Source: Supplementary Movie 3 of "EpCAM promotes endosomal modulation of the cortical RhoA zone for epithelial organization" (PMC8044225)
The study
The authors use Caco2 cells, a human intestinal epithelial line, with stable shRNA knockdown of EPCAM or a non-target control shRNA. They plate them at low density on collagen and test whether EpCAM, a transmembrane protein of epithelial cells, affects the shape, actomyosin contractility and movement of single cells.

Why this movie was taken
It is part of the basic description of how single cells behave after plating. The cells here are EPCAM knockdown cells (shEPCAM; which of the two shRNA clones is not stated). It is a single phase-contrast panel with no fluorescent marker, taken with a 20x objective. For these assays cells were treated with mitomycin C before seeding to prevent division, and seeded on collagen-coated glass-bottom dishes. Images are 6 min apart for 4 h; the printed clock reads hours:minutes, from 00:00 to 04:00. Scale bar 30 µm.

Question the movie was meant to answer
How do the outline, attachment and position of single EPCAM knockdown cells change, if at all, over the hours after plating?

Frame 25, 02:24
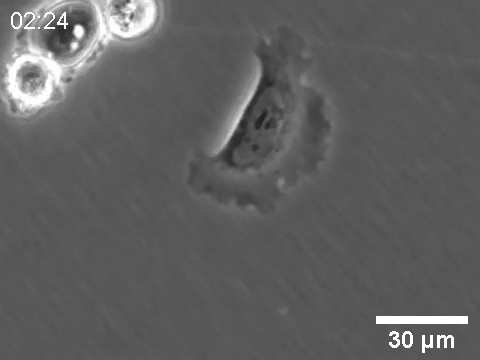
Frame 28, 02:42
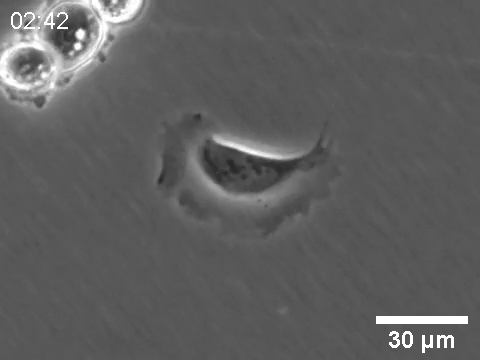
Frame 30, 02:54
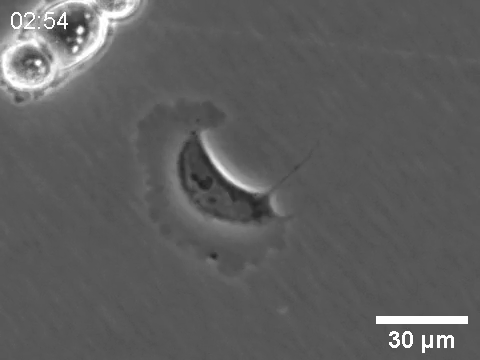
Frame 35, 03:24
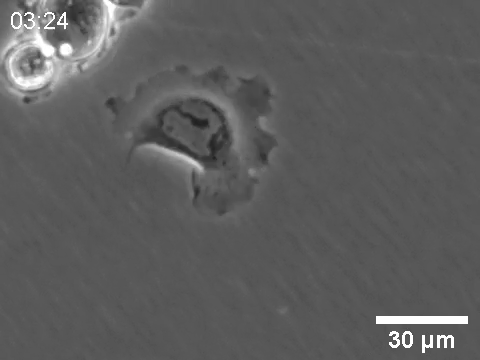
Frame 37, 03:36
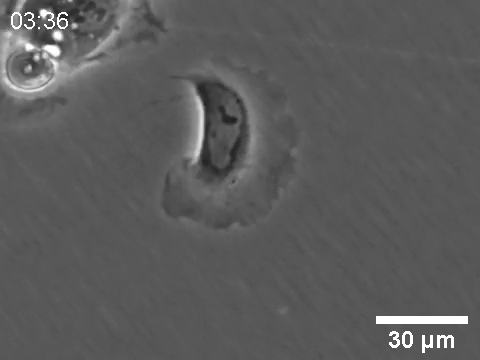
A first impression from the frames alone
The turning closes into a nearly repeating orbit of place and shape, and the turn seems to get faster. Seen: the 02:54 and 03:54 cells have nearly the same shape and orientation (rear facing up and right, hooked upper-left lamella, threads at the right end), with bodies only about 5 µm apart; 03:00 and 04:00 match similarly. By eye, a left-facing rear recurs after about 84 min (02:12 to 03:36), an upward-facing rear after about 66 min (02:42 to 03:48), and the later poses after about 60 min. The loop is smaller than or similar to the width of the cell, so it re-treads ground it has already covered. Inference: the cell may have settled into a limit cycle of front growth and rear release, or its own trail may help hold it there. The notes describe the turning but not this recurrence.

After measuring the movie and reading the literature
Circling cell comes close to earlier places
One gut-derived cell lacking EpCAM turned clockwise on the screen for almost two full turns, faster late in the movie, and came within about 5 µm of an earlier place at 3 of 14 starting times, which is no closer overall than chance for a cell that keeps turning; whether anything holds it on an orbit is untested.

First, what could not be tested: the movie holds one C-shaped cell and under two turns. Convergence to an orbit, guidance by a trail and the role of EpCAM are therefore untested. The one runnable test, closure against the cell's own shuffled steps and turns, came out against a special orbit (median closure P = 0.20, minimum P = 0.53), with low power.

What is seen, in 1 of 1 C-shaped cell: the rear holds its direction until about 01:24, then swings clockwise on screen by about 700° by 04:00. A full revolution takes 88 min from frame 18 and 62 min from frame 30. Mean rate rises from 3.8 to 6.0°/min (permutation p = 0.010), but there is no trend before frame 31 and that split was chosen afterwards.

The repeat is real but selective. One turn later the body is within 5 µm at 3 of 14 starts and within 8 µm at 6 of 14; from frames 20-27 it misses by 10-16 µm, on an orbit of 11-16 µm radius. Of four pairs named by the reader, 2 are within 5 µm: 02:54/03:54 and 02:42/03:48; 03:00/04:00 is 10.5 µm apart. The 02:54/03:54 image match, 0.53, is the best at long lags among frames 23-41. Once rotated into register, shapes one turn apart are no more alike than others. The radius shrinks and the centre moves about 7 µm. Steady turning within the cell's own width explains this simply; a limit cycle or trail is not excluded.

The paper already says C-shaped knockdown cells 'spun around', citing this movie. Fig. 1 and Supplementary Fig. 1 do not measure rotation. The nearest mechanism opened is a model whose cells rotate with a radius near cell size. What is left as new is a measurement in one cell. Circling is not exclusive to the knockdown: the one control cell tracked in Movie 1 turned about 280° on a wider arc, and 0 of 3 non-C-shaped knockdown cells in Movies 2 and 5 circled. Caco-2 nuclei have a known clockwise rotation, but two cells and an unknown viewing side decide nothing.

A weaker lead: hand-marked nucleoli turned 93° net while the rear turned 382° (frames 30-41). Automated registration summed to -372° over frames 28-41, which would mean rigid turning. The two disagree after frame 36, so this needs a nuclear marker. All rates rest on the printed 6-min clock; Methods state 10 min.

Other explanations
LIMIT CYCLE (about 0.12): for, 30/40 and the steady late rotation; against, the turn time (88 to 62 min) and radius (15.6 to 11 µm) are still changing and the centre moves about 7 µm. Convergence is untestable in under two turns. 

OWN TRAIL (about 0.12 as contributor): for, Caco2 and MDCK cells are drawn to visited areas and some starts close within 5 µm; against, closure is not beyond chance. No trail test was possible. 

HANDEDNESS (about 0.2 as contributor): for, isolated Caco-2 nuclei rotate clockwise from above, about 50°/h, and the 2 of 2 cells tracked here turn clockwise on screen; against, 2 cells only, viewing side unknown, and the hand-marked nucleolar axis moved +14° while the rear moved -144° (frames 34-38). 

NEIGHBOUR OR FLOW (about 0.05): a floating cell passes at 01:24-01:36 as turning starts; turning continues over 2 h without it. 

ARTEFACT (about 0.02): low drift, no repeats. Rates rest on the printed 6-min clock; Methods say 10 min. 

Contributors can coexist with the best explanation, so these do not sum to 1.

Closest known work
NEAREST: PMC8044225 (source, passages opened): the same cell and its spinning. Left as new: the measured turn rate, its rise, and the occasional near-return, in 1 cell. 
PMC5705165 (passages opened): model cells lock into rotation with radius comparable to cell size; it also says keratocytes often change from straight to circular paths. Same: small-radius turning of a polarised cell. Differs: model and keratocytes, not Caco2. 
PMC12387757 (passages opened): isolated Caco-2 nuclei and cytoplasm rotate clockwise from above, about 50°/h, mostly suppressed by blebbistatin. Same: cell line and collagen-coated glass. Differs: circular non-migrating cells; migratory cells excluded. 
PMC8257581 (passages opened): MDCK and Caco2 footprints shape later paths. Same: returning to visited ground. Differs: line oscillations and 2D walks. 
PMC6050267, PMC12582641 (abstracts only): stress fibres and cell body roll in keratocytes; warns of out-of-plane nuclear rotation.

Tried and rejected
Whole-cell threshold masks merged with neighbours or lost lamella and dark-body masks sometimes caught lamella; their areas and centroids are not used. Body position is the rear midpoint moved 9 µm inward, checked at 0-13 µm. Control-cell direction from dark ruffles was erratic and replaced by path heading, a different measure from the rear normal used in the knockdown cell. A first Movie 1 script failed. Nucleus registration recovered a known 25° rotation as 24° but was ambiguous on several real steps; its total, which goes against the nucleus-lag reading, is reported and not relied on either way.

